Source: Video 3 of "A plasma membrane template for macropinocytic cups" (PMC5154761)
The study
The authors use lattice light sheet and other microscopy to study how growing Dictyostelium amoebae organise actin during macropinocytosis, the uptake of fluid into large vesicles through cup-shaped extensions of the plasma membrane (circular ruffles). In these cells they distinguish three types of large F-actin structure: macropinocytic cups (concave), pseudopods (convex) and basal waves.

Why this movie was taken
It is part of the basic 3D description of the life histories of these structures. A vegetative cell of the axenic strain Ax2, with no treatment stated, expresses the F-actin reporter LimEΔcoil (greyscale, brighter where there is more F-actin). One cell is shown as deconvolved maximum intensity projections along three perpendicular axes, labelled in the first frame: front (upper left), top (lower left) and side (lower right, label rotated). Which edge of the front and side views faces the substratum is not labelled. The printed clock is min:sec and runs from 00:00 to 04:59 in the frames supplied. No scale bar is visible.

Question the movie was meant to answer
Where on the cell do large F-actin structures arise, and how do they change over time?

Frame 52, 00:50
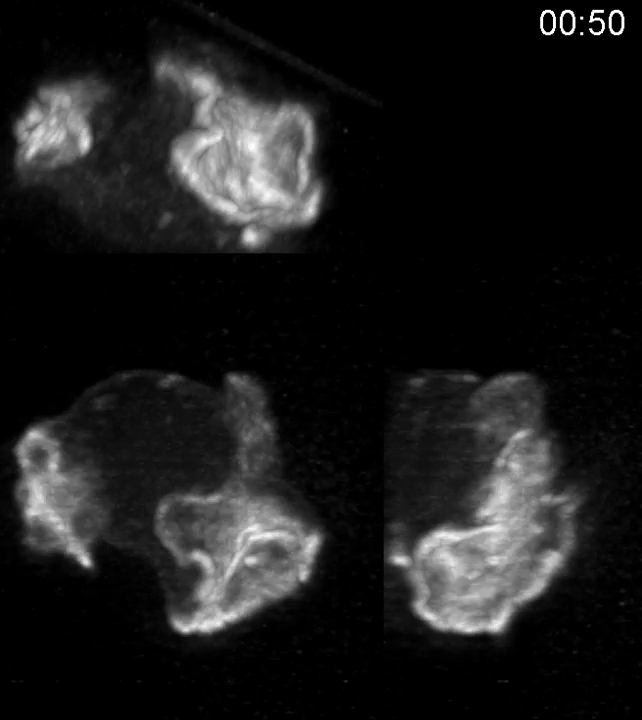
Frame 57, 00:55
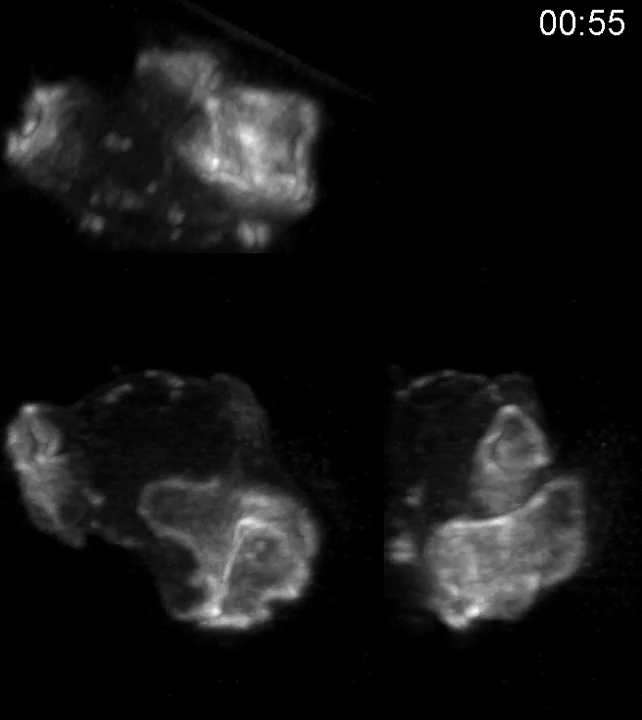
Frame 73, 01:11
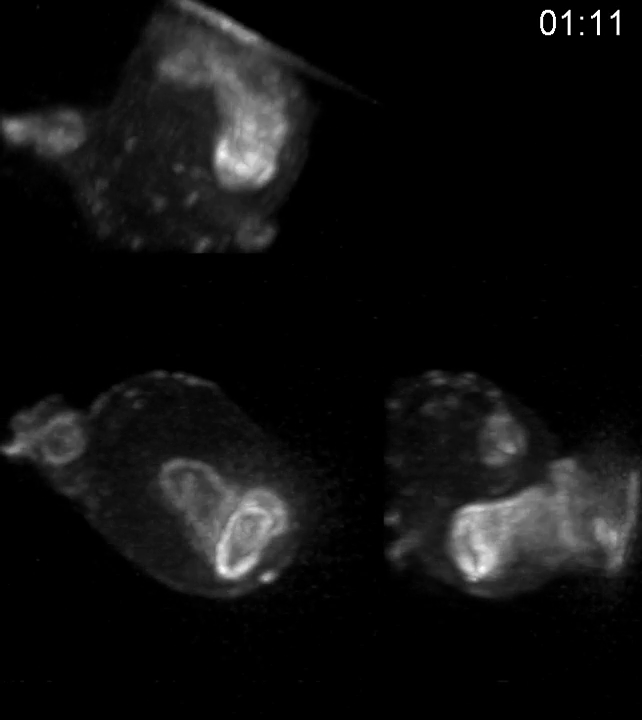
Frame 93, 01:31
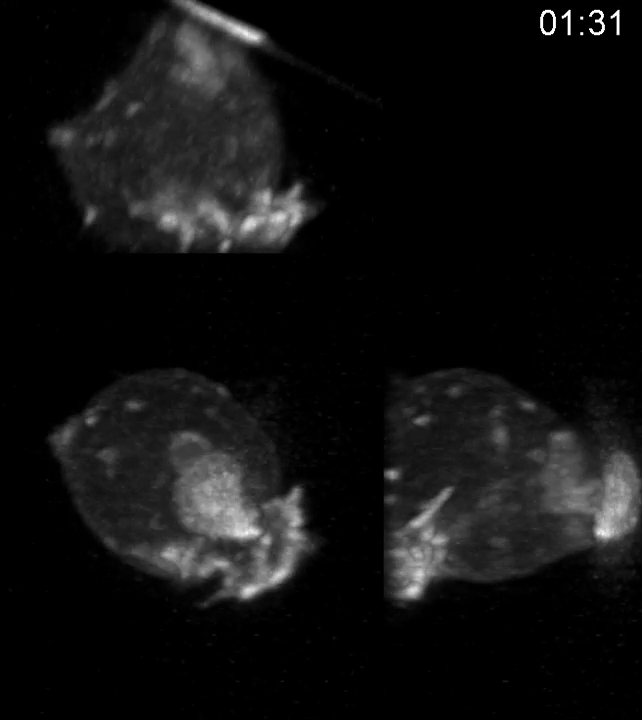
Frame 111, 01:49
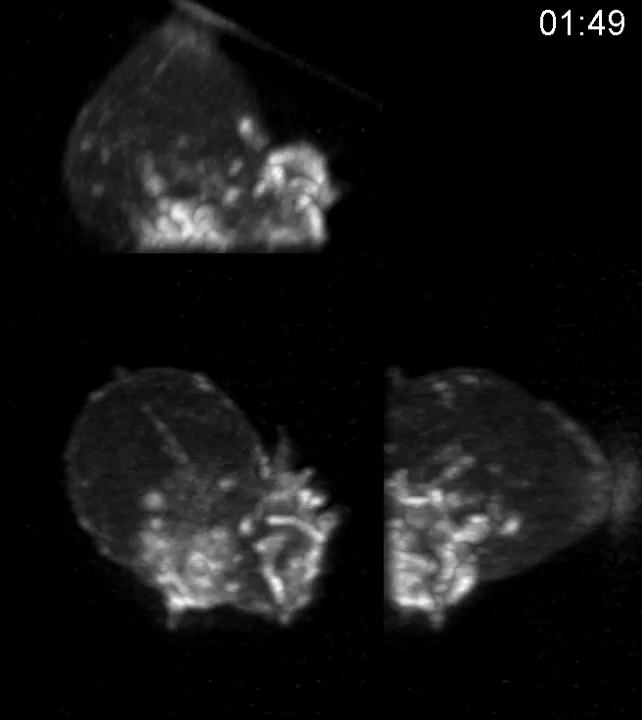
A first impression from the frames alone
The deep cup dims along its whole length while actin above it persists. Seen: at 01:11-01:16 the column is bright from its rounded lower end upward. At 01:24 it is a dim body with a smooth outline and little change in size, while the patch above it stays bright. Known: sealed macropinosomes shed their F-actin coat. Inference: a sharp difference between body and mouth region fits a vesicle sealed below a rim that is still active. It also suggests that disassembly is triggered across the whole compartment rather than spreading from one end. The top-view ring also shows a second inner contour just beforehand (01:11-01:16), which could be a narrowing neck inside a wider cup. This may be the best closure candidate in the movie.

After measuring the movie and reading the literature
Deep cup loses its actin almost all together
In one drinking amoeba, the deep part of one fluid-gulping cup loses its actin coat along its whole length within about ten seconds while a neighbouring actin-rich lobe stays bright, as expected for a vesicle that has just pinched off, although neither sealing nor what starts the loss can be seen.

Growing Dictyostelium cells drink by closing actin-lined cups. The reader saw a deep cup dim along its length while actin above it stayed bright, and proposed a vesicle that had just sealed.

Sealing cannot be tested here. Only F-actin is labelled, only projections are supplied, and the top of the complex meets the edge of the imaged volume. No void could be identified after the fade.

The dimming is real, in one column of one cell. Each frame is rescaled, so I compared the column with a neighbouring actin block in the same frame. It falls to 0.4-0.5 of its frame 77-79 value by frame 84 and to about 0.1 by frame 92; the 75-to-25% loss takes about 8 s. The block holds against cytosol to about frame 90, then fades too. The column stays smooth, and its area falls only about 12% to frame 87.

Loss is close to simultaneous, but the neck end leads by 1.0-3.7 frames in 12 of 12 fits of this event. Synthetic fronts show that the test excludes an 8-frame transit, not one of about 4. A single switch along the whole compartment is therefore not established.

The anatomy differs from the first reading. The 'patch above' is partly a separate lobe with its own top-view ring and partly a bright slab on a fixed oblique line that extends beyond the cell, probably the volume edge. Tilt explains the double contour better than a neck.

Does the lobe separate before the actin goes? In the front view the gap half-time precedes the body's by 3 frames; in the side view by only 0.4, and at 25% the order reverses. So the order is mixed.

In Video 5, the authors' closure example, one cup fades in about 10 s, and two bodies in Video 1 fade while another cup is still bright. Against this, a cup in Video 7 fades without an evident vesicle. Closure remains the better account, about 0.6, against about 0.33 for a failed cup.

The source paper prints this event in Figure 1C but discusses only the ruffle below. PMC7614961, opened, already states that released macropinosomes rapidly lose their F-actin coat, and describes basal closure, lobed closures and fading cups. What is left is a slight neck-first order in one event, too little to call new.

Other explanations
(1) Failed cup: F-actin fades without closure, a known outcome (PMC7614961: the PIP3 domain fades, followed by its F-actin). For: no sealing evidence here, a similar fade in one Video 7 cup, mixed gap order. Against: the body stays deep and smooth with nearly constant size as it dims. About 0.33. (2) Display scaling or bleaching explains the dimming. Against: a ratio to a structure in the same frame removes scaling, and that structure does not fade with it. Under 0.03. Separately, the bright slab on the oblique line is probably a boundary effect of the imaged volume (about 0.85, inference; similar line in Video 7; Methods describe iterative deconvolution but I found no mention of the line). (3) Actin loss as a fast neck-to-base front rather than one switch. For: neck leads in 12 of 12 fits of this one event, 1.0-3.7 frames. Against: the body moves and the neck starts dimmer, and the lead is only 1.0 frame in one side-view fit. About 0.3; a slow front of 8 s is excluded. (4) Second inner top-view contour as a constricting neck, about 0.15. Overlap of different depths of a tilted column is likelier, about 0.7: contours are present from about frame 65 to 80 without clear shrinkage.

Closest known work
Nearest: PMC7614961 (Lutton 2023), opened in passages. Same: lattice light sheet of Ax2 with an F-actin reporter; released macropinosomes keep an F-actin coat and rapidly become invisible as it is lost; basal closure releases a macropinosome near the base of a deep narrow cup while PIP3 domain remains above; lobed cups close to release several macropinosomes; some cups just fade. Differs: a PIP3 reporter resolves closure there; in the passages read I saw no measurement of F-actin loss along the axis. What is left as new: only a possible 1-4 s neck-first order, in 1 event. Also opened in passages: PMC7616836 (coat kept for some seconds, then lost) and PMC6304742 (vesicle 'rapidly loses its F-actin coat'). Not opened, abstract only: PMC8590015 (Phafin2 and actin around new macropinosomes).

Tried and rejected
A first side-view line crossed out of the column and ran into the bright slab; replaced by curved paths. A first Video 5 line ran through the cell's moving outline; three lines were then used. Gap-before-fade as a firm claim: dropped, because the side view does not support it. Cytosol alone was rejected as the main normaliser because its grey level varies with frame scaling; its results are still given. A dark void after the fade: none identifiable, and a projection could hide one. Shape after frame 88: the threshold leaks into the cell body. The left small cup of the main movie: its body seems to fade beside a bright tip, but the tip enters the ROI, so it is not counted.

